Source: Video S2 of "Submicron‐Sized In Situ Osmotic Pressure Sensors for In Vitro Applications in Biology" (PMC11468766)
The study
The authors make liposomes loaded with a FRET donor dye (ATTO 488) and acceptor dye (ATTO 542) as osmotic pressure sensors, and test them in cultures of mouse MC3T3-E1 pre-osteoblasts. The sensors are PEG-coated and contain 0.05% NaCl; water leaving or entering the liposome changes the dye concentration inside and so the FRET efficiency.

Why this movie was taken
It is the donor channel of one time-lapse recorded while the culture medium was exchanged; companion movies show bright field, FRET channel, FRET ratio and calculated pressure. Green is donor emission (excitation 458 nm, detection 468-538 nm). The cells carry no stated fluorescent label. During the recording, liquids were removed and added several times: medium (MEM alpha with 10% artificial serum) or the same medium with 0.3% extra NaCl, each without and then with sensors (125 µg/mL). Confocal, single panel, 10x/0.3 water objective, one frame every 21 s for about 24 min. No scale bar or clock is printed.

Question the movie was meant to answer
How does the donor signal around the cells behave as the medium is exchanged?

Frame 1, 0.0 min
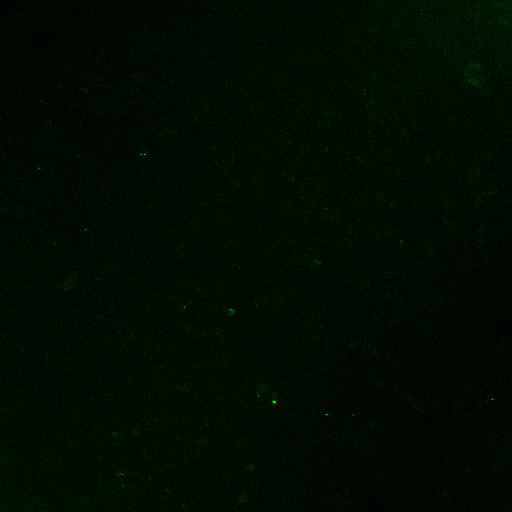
The system is a culture of adherent mouse pre-osteoblasts, bone-forming precursors whose membranes pass water readily, in a medium that will be swapped for a saltier one. An extra 0.3% NaCl adds roughly 100 mOsm, enough to draw water out of cells until ion uptake and other volume regulation compensate. The liposome sensors respond more simply: water crosses their bilayer much faster than salt does, so in saltier medium they should shrink, crowding ATTO 488 and ATTO 542 together, raising FRET and dimming the donor. Their 0.05% NaCl filling is already far more dilute than normal medium, so they probably lose water there too. The PEG coat should limit sticking to cells. Donor brightness alone also depends on how many liposomes are present, so it cannot by itself report pressure.

At this point the medium seems to hold few or no sensors: donor emission is near background, without the diffuse glow that a suspension of submicron liposomes should give at 10x. The unlabelled cells are therefore almost invisible. The scattered bright specks and few faint rounded patches are probably autofluorescent debris or rounded cells, though stray liposome aggregates are possible. This is effectively the baseline against which sensor addition can be judged.

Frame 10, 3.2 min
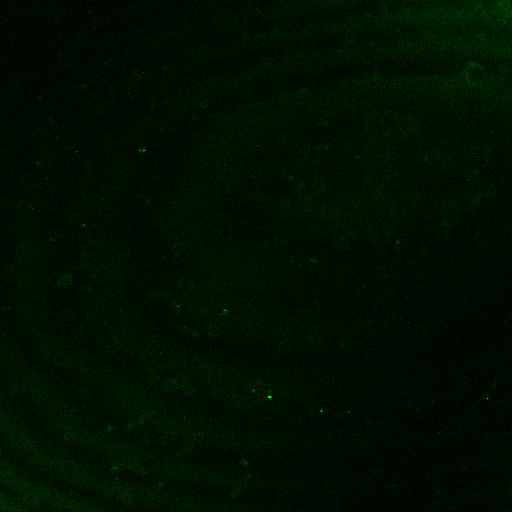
The culture is probably going through its first liquid removal or exchange, and the medium still holds no detectable sensor population. From about 1.4 min, shifting bands cross a field that was even before. They are best read as interference from light reflected at a moving or thinning liquid surface, not donor emission patterned by cells, because they change spacing and direction within tens of seconds and ignore cell positions. The slight brightening along them is therefore not evidence of liposome arrival, which should raise the whole extracellular space and leave cells as darker shapes.

The bright specks and the faint rounded bodies keep their arrangement, sharing only a small common shift late in the interval, so they are probably attached to cells or the dish rather than suspended in the liquid being moved. The pre-osteoblasts may be feeling brief shear, and osmotic stress if the incoming medium is saltier, but without sensors to outline them any volume change is invisible here.

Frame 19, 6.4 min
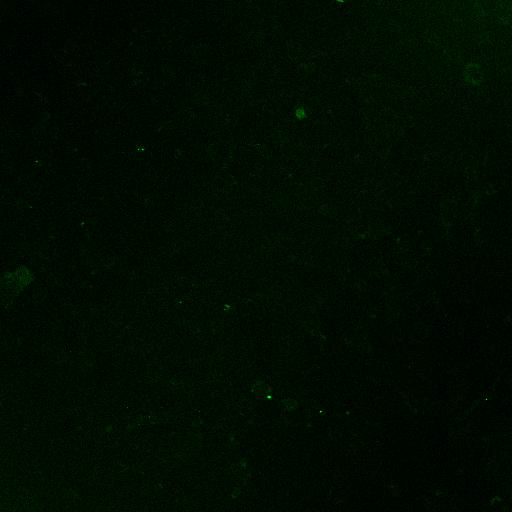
The pre-osteoblasts are now under a refilled, settled layer of liquid without detectable sensors. By the authors' list of steps this is the medium with 0.3% extra NaCl, so the cells should be losing water and starting to correct their volume, although donor emission reports neither. The interference bands give way partway through the scan at 3.9 min and are gone by 4.2 min, as liquid covers the cells again.

Donor emission then creeps up by about 40% by 6.4 min but only returns to its starting level. Without sensors, this slow rise probably reflects optics or focus settling after the refill, and it warns that similar rises need not mean mixing.

The exchange rearranged some loose material. By 4.6 min a compact round body and a larger irregular patch have appeared, and both then hold still. They are probably detached, autofluorescent cells or debris carried in by the flow and settled. The main bright specks stay put, which supports attachment to cells or dish. However, a faint rounded body near the new patch has left its earlier position, so my earlier inference that the rounded bodies were attached does not hold for all of them.

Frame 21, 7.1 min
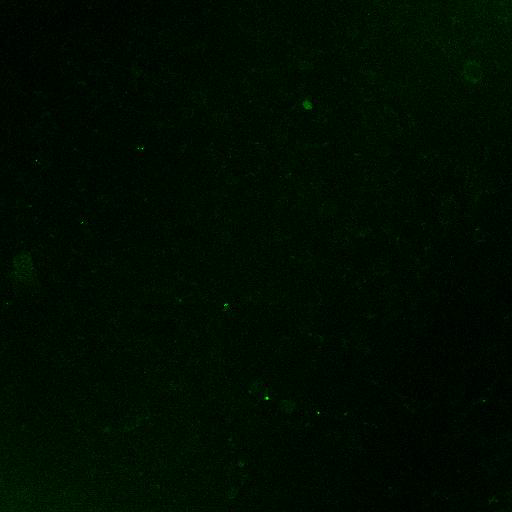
The liquid over the pre-osteoblasts is probably being disturbed again, perhaps as the next removal or addition begins, but donor emission stays near background, so sensors still have not arrived. The evidence is in the loose bodies: both hold still until 6.7 min. Within the next 21 s the compact round body is displaced by about its own width, and the large patch shifts and changes from an irregular to an oblong outline, as a floppy object would when it turns or folds.

Active crawling is unlikely. At a typical 10x field size this step is on the order of 20 µm, whereas adherent osteoblast-lineage cells usually move about a micrometre per minute or less. Both bodies were therefore resting on the culture, not attached. The main bright specks and the faint ring-shaped body move only slightly, consistent with anchorage to cells or dish. The adherent cells' osmotic state remains unreadable.

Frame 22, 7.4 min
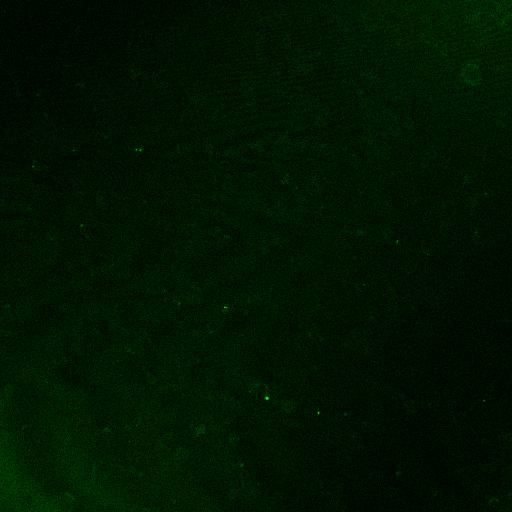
Liquid is now being drawn off the pre-osteoblasts, which supports the earlier reading that a new handling step was starting. Within 21 s the compact round body and the large oblong patch have both left their places, as unattached cells or debris would in a current. A small faint patch has appeared elsewhere near the culture's lower edge of view, perhaps carried in, but it cannot be matched to either body. The main bright specks and the ring-shaped body stay within a few micrometres of where they were, so their anchorage survives this flow.

The background rises by about half, most at two opposite corners, with fine striping near one of them. This is probably reflection from a moving liquid surface again. It is not a first trace of sensors, because the companion FRET channel does not brighten with it and no cells stand out as dark shapes. Any osmotic response of the cells to the saltier medium now being removed stays invisible in this channel.

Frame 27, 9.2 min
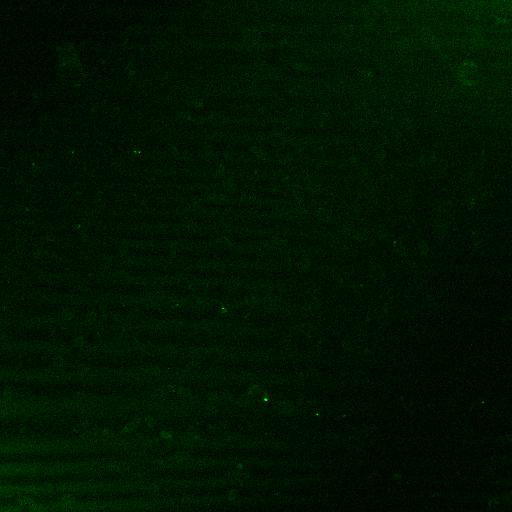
The pre-osteoblasts are probably now under a thin, fairly still layer of leftover saltier liquid between removal and refilling, with still no detectable sensors. The loose material times the current: the small faint patch near the lower edge moves between 7.4 and 8.1 min, then holds its place. A larger faint patch, first seen at 7.8 min, settles at about the same time and afterwards shifts only slightly. It may be the oblong body lost earlier, but its outline is too vague to match. The ring-shaped body and bright specks hold through this, as anchored objects would.

The bands keep changing spacing and direction until 9.2 min, much as in the first exchange, so they fit a shifting liquid surface. The background rise at 7.4 min has not built up, as expected for reflection from a thin film without sensors. A thin film could concentrate by evaporation and stress the cells osmotically, but nothing here reports their volume.

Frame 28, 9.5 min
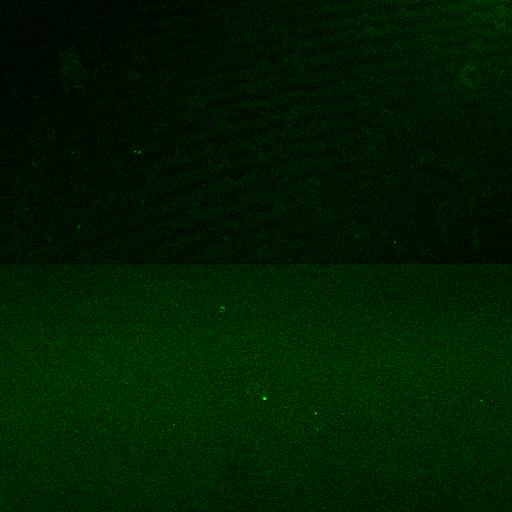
Sensor-bearing medium has just reached the pre-osteoblasts: the liposomes arrive partway through this scan. The image is scanned line by line, so the sharp edge across it is a moment in time, not a boundary in the culture. Before it, the thin-film bands persist; after it they are gone, and diffuse donor emission fills the field. The companion FRET channel, dark until then, lights up at the same scan line, so the glow comes from liposomes carrying both dyes and not from stray light. By the authors' list of steps they come in normal medium, so the cells also return from saltier liquid to their usual osmolarity.

The step is too abrupt for mixing or water leaving liposomes. Probably rising liquid suddenly covered the cells, or a front swept past. Donor emission climbs further and then falls by about a quarter before the scan ends. FRET emission follows it closely, so this reflects how many sensors lie in the optical section, not their volume.

The main bright specks hold within a few micrometres, so they survive the inflow. The faint patches near the lower edge are no longer distinguishable, either swept away or hidden. Light from sensors above the cells probably fills in any shadows, since no cells clearly stand out yet.

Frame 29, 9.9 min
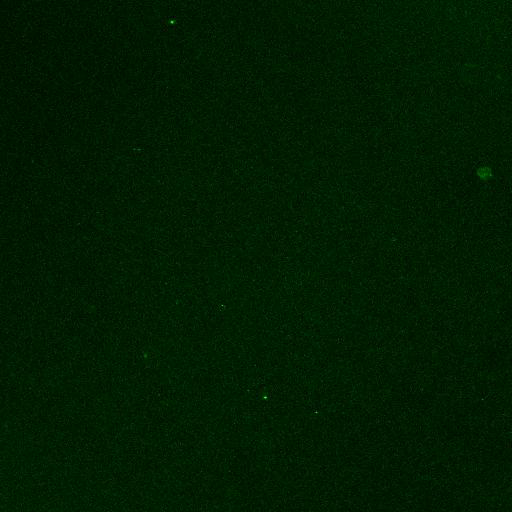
The pre-osteoblasts are now bathed in the sensor suspension in normal medium. The thin-film bands are gone, and donor emission is diffuse and even across the whole field, at more than twice its level under sensor-free medium. It is dimmer than late in the last scan, but the companion FRET channel dimmed in the same proportion. Fewer liposomes therefore lie in the optical section, probably as the pulse spreads or focus shifts; osmotic shrinkage would have moved donor and FRET emission in opposite directions.

In the companion bright-field movie the cells turn paler and smoother within this refill. That is what swelling would do when saltier liquid is replaced by normal medium, although a change in optics could add to it. In donor emission the cells are still hardly visible as dark shapes.

The inflow rearranged loose material again. A compact round body and a bright speck have appeared at new sites, while the ring-shaped body is dim against the glow but still in place, so it remains anchored. The main bright specks also hold.

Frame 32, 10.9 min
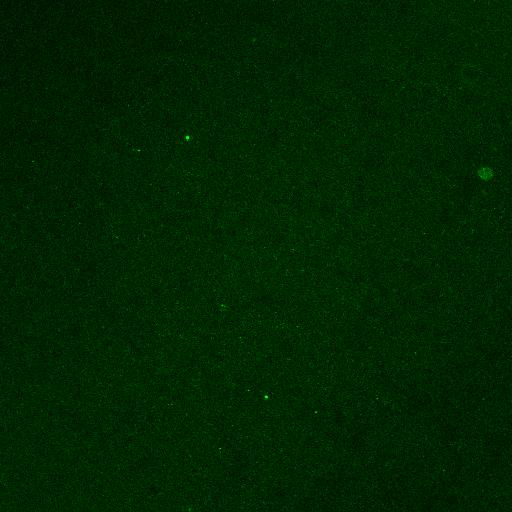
The sensor suspension is filling the space around the pre-osteoblasts, and the first cells now stand out as shapes that exclude it. Donor emission has climbed by about a third since 9.9 min, and the companion FRET emission climbs in step, so more liposomes are entering the optical section rather than swelling. Mixing probably drives this, but the sensor-free refill also brightened slowly, so settling focus may contribute. Dark patches appear in both channels, about 8% dimmer than their surroundings in donor emission, and they lie on adherent cells in the bright-field movie. The PEG-coated liposomes thus stay mostly outside the cells, while sensor light from above partly fills the shadows.

The medium itself is still flowing. A bright speck I noted as newly arrived drifts steadily across the field, and a fainter one travels roughly parallel to it. If the field is about a millimetre wide, the bright speck slows from roughly 5 to 3 µm/s, as a suspended aggregate or debris would in a decaying current. Such flow would carry liposomes much faster than their own diffusion. Meanwhile the compact round body and the other main specks stay put, so they rest on or adhere to the culture.

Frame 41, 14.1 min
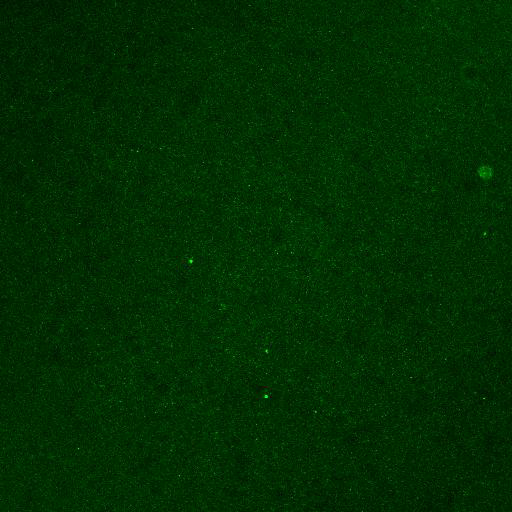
The liquid over the pre-osteoblasts keeps circulating instead of coming to rest, so I revise my 10.9 min picture of a simply decaying current. With the same rough field size, the bright drifting speck now moves at about 1 to 1.5 µm/s with little further slowing. A fainter one travels roughly parallel at about 3 µm/s and has not slowed. Different speeds along one direction suggest particles at different heights above the cells, since flow falls toward the culture surface. Slow convection, from temperature differences or evaporation, could probably sustain this. The compact round body and the main anchored speck hold still.

The sensor suspension is nearly settled around the cells. Donor emission rises until about 12 min and then almost levels off at about four times its sensor-free level. FRET emission keeps a fixed proportion to it, so the liposomes sit at a steady volume in normal medium. The cells' shadows deepen slightly, to about 10%. They may be regaining height after the saltier medium, but fuller mixing or settling focus would also sharpen them. The small ring with a dark centre lies on a spread cell with a round nucleus in bright field, so it is probably autofluorescence around that nucleus rather than a rounded cell.

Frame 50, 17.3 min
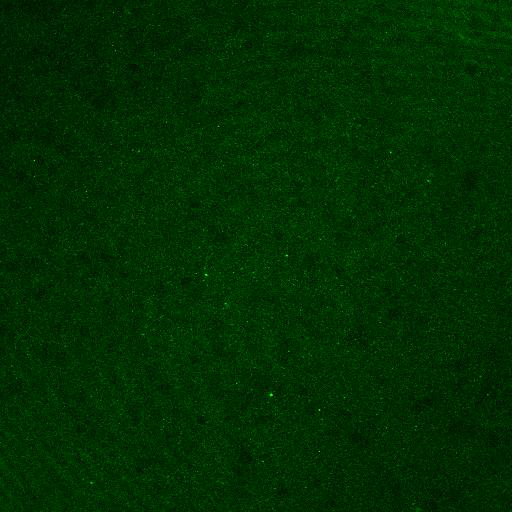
The sensor suspension over the pre-osteoblasts is being drawn off, leaving a thin sensor-bearing film in which the cells show up best. The slow drift persists to 14.8 min; by 15.2 min the bright drifting speck has gone from its path and the compact round body has shifted slightly, and by 15.5 min that body is gone, so it was only resting on the culture. Different specks then cross between scans, and faint bands at 16.2 to 17.3 min mark a moving liquid surface. The main anchored speck holds within a few micrometres.

Dark patches now stand out across the culture, about 15% dimmer than their surroundings against 10% before removal. They keep their places and lie on adherent cells in the companion bright-field movie, so they are cells excluding the liposomes. With less suspension above, there is less overlying light to fill their shadows, which explains the gain in contrast without any change in cell volume. One such patch lay beside the round body at 14.1 min and stayed after that body was swept off.

The average glow hardly changes, since enough sensor remains in the optical section; donor and FRET emission keep nearly the same proportion, so the leftover film is not measurably saltier.

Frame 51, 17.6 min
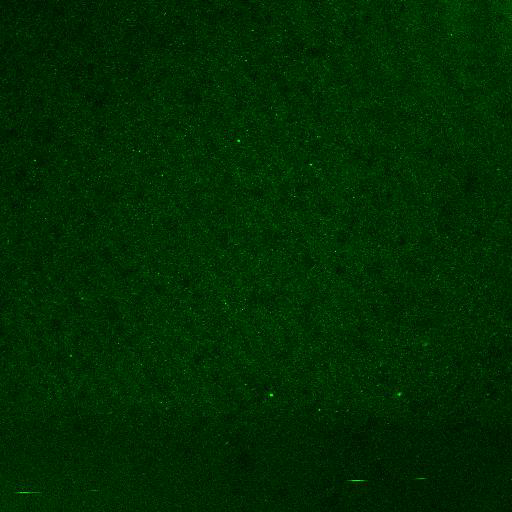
Saltier sensor medium reaches the pre-osteoblasts late in this scan, and its shrunken liposomes send more energy to the acceptor. Within a few scan lines donor emission dips by about a sixth, while the companion FRET channel brightens by about a quarter. Dilution, withdrawal or a moving liquid surface would not raise one as the other falls. By the authors' list of steps this is sensors in medium with 0.3% extra NaCl. These liposomes were suspended in it beforehand, so they probably arrive already shrunken; the edge shows one suspension replacing another, not water leaving a given sensor.

The liquid surges at the same time. Several particles appear as thin streaks along the scan lines. Such smearing needs them to travel tens of micrometres while a line or two is recorded, perhaps around a millimetre per second, far above the earlier drift of a few µm/s. Several loose specks have left and others have arrived, while the main anchored speck and a smaller neighbour hold their places despite the flow.

The adherent cells still exclude the liposomes on both sides of the edge, more weakly in donor emission behind it, so they have not visibly collapsed in the first seconds of the salt step.

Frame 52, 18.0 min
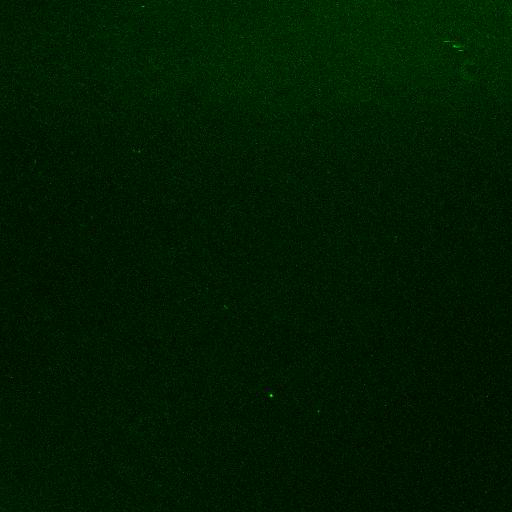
The pre-osteoblasts are now under the saltier sensor medium and have probably shrunk. Their dark shapes, about 15% dimmer than the surroundings in the last scan, vanish from donor emission within about 21 s and nearly vanish from the companion FRET channel, which is still bright. Dimness alone therefore does not hide them. In bright field the same cells change from smooth to sharply wrinkled in this interval, as water loss would do. Thinner cells displace less sensor suspension in the optical section, so their shadows fill in. A focus shift or sensor entry into damaged cells could contribute, but the main anchored speck stays sharp.

Donor emission has fallen from the normal-medium level for two reasons. The salt step raised FRET and dimmed the donor at the end of the last scan. During this scan donor and FRET emission then drop together by about a third, so fewer liposomes lie in the optical section, much as after the first sensor addition. FRET relative to donor stays about 1.7 times its earlier value, so the sensors remain shrunken.

Streaked particles early in the scan show liquid still moving. The main speck and a smaller neighbour hold; several looser ones are gone.

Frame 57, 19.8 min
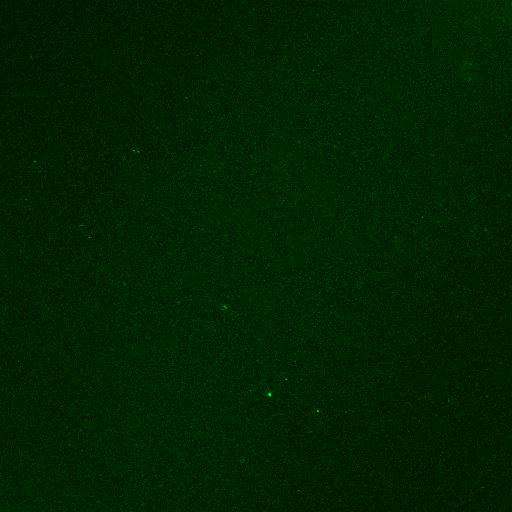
The pre-osteoblasts sit in saltier sensor medium that is settling, and they stay shrunken. Donor emission is lowest and even at 18.4 min, without thin-film bands, then climbs by about a third by 19.8 min, most along a broad diagonal zone. The companion FRET emission climbs in nearly the same proportion, so this rise means more liposomes in the optical section, or focus settling, and not sensors swelling back. It resembles the slow rise after the first sensor addition.

This time the cells do not reappear as dark shapes while the suspension brightens, whereas after the first addition they emerged within about a minute. They also remain wrinkled in bright field, so the cells probably keep a reduced height and no recovery of volume is visible yet.

From 18.7 min, one small speck drifts past the main anchored speck on a curving path at roughly 2 µm/s, assuming a millimetre-wide field, suggesting renewed slow circulation. The main speck, its neighbour and the faint ring-like body keep their places, so they probably adhere to the culture.

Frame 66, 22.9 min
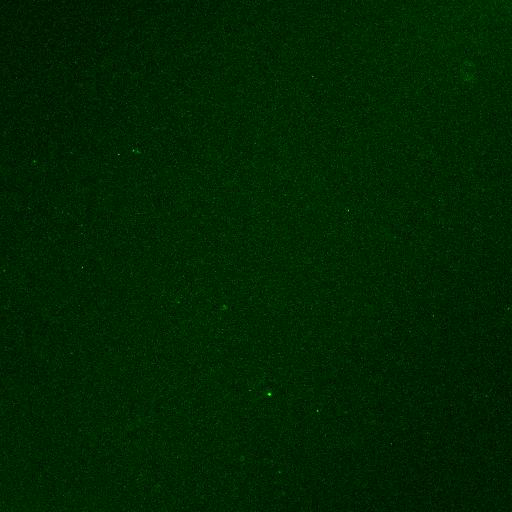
The saltier sensor suspension around the pre-osteoblasts is close to settled. Donor emission is less than a tenth higher than at 19.8 min and hardly rises across the last scans. It settles about a fifth below its level in normal medium, while the companion FRET emission is about a third higher than it was there. More liposomes alone could not produce that opposite change, so the sensors are holding a smaller, higher-FRET volume.

The speck that passed the main anchored speck now slows from about 1.7 to 0.5 µm/s, assuming a millimetre-wide field. Another follows a nearly parallel path and falls from about 0.8 to 0.5 µm/s. A third, across the culture, shows no such slowing, so circulation has not stopped everywhere. The slowing specks may be aggregates or debris sinking into the slower layer above the cells, or local convection may be fading.

The main speck, its neighbour and the ring-like body hold, supporting adhesion. The adherent cells still cast no shadows in the suspension and look wrinkled in bright field. About five minutes after the salt step there is thus no visible regain of volume, although donor emission gives no number for it.

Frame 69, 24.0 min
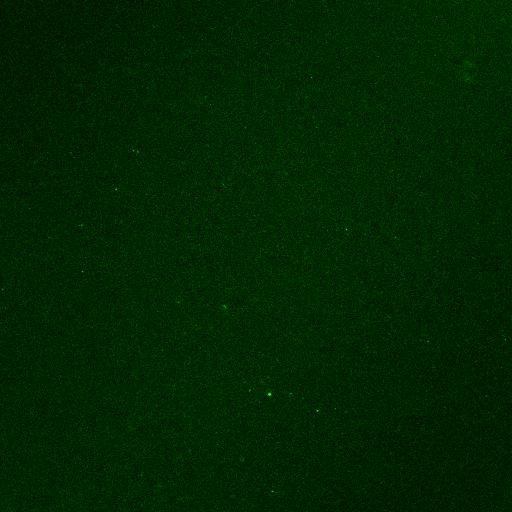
The saltier medium over the pre-osteoblasts keeps circulating gently, while its sensor emission stays level. Donor and companion FRET emission hold a constant proportion, so the liposomes are at osmotic balance with this medium. Several loose specks travel in nearly the same direction at steady speeds, about 1.1 µm/s for one and 0.6 µm/s for another, assuming a millimetre-wide field; a third barely moves. This weakens my 22.9 min idea of fading convection and again suggests particles at different heights in a sheared flow. The main speck, its neighbour and several fainter bodies hold, as adherent material would. The ring-like body also holds its place, although its outline now looks broken; the cell under it has narrowed in bright field, so the autofluorescence around its nucleus has probably been pulled in with it.

The adherent cells still cast no shadows and remain wrinkled in bright field, so over six minutes of saltier medium they show no clear recovery. Donor emission ends about three times its sensor-free level but a fifth below its level in normal medium. That deficit is read as osmotic only because FRET emission is higher; donor brightness alone could not separate it from fewer sensors.

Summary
Pre-osteoblasts gain or lose water when medium salinity changes. Sensor liposomes do too, and shrinkage crowds their dyes, raises FRET and dims the donor. Donor emission therefore mixes liposome number with liposome volume.

Emission starts near background. Liquid is removed from about 1.4 min, replaced by sensor-free saltier medium at 3.9-4.2 min and drained again from about 7.1 min. Loose bodies are swept away and moving bands mark a thin liquid surface, but no sensor signal appears. At 9.5 min sensors in normal medium arrive within one scan, in donor and FRET channels together. Emission dips, then climbs from 9.9 to about 12 min and nearly levels off, while cells emerge as dark shapes that exclude the liposomes.

This suspension is drawn off from about 15 min, and the cells stand out best in the remaining film. Late in the 17.6 min scan saltier sensor medium arrives: donor emission drops while FRET emission rises. By 18.0 min the cells' shadows have gone as the cells wrinkle in bright field. Donor emission recovers partly until about 22 min, then stays level to 24.0 min.

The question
The movie answers it when read with the authors' list of steps and the companion channels. Around the cells, the donor signal is near background without sensors, whether or not the medium is salty. It jumps when sensors arrive at 9.5 min, reaches about four times its sensor-free level in normal medium, and falls when saltier sensor medium replaces that suspension. At the end it is about a fifth below its normal-medium level.

The fall at 17.6 min is osmotic at least in part: donor emission drops by about a sixth while FRET emission rises by about a quarter, which dilution cannot do. The further fall by 18.4 min and the slow rises after each refill occur in both channels in nearly constant proportion, so they follow sensor number or optics. The liposomes were already suspended in saltier medium, so the movie compares two suspensions and does not time their shrinkage. Pressure itself needs the FRET ratio.

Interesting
1. The dark patches are adherent cells, which displace the sensors: they overlap cells in bright field, deepen from about 8% at 10.9 min to 15% at 17.3 min, and vanish by 18.0 min as the cells wrinkle. Confidence is high that they are cells, moderate that shrinkage erased them, because focus or sensor entry could contribute. Confocal stacks with a cell-impermeant dye of unchanging brightness would give cell height.

2. The cells show no clear recovery during the six minutes after the second salt step. In NIH/3T3 fibroblasts, cells can recover from a comparable 100 mOsm NaCl challenge (PMC11581439), so these pre-osteoblasts may be slower, or handling and repeated osmotic swings may have harmed them. Confidence is low; longer recording with a viability dye and a single salt step would test it.

3. Particles reach perhaps 1 mm/s at 17.6 min, and rounded bodies are swept off during exchanges. MC3T3-E1 cells are known to answer fluid shear with TRPV4-dependent calcium signals, and hypotonic solution also activates TRPV4 in them (PMC6801562). Each exchange could therefore deliver a mechanical as well as an osmotic stimulus. Confidence is high for flow, low for a cell response, which is not visible here. Calcium imaging during salt-free exchanges and slow perfusion would separate the two.

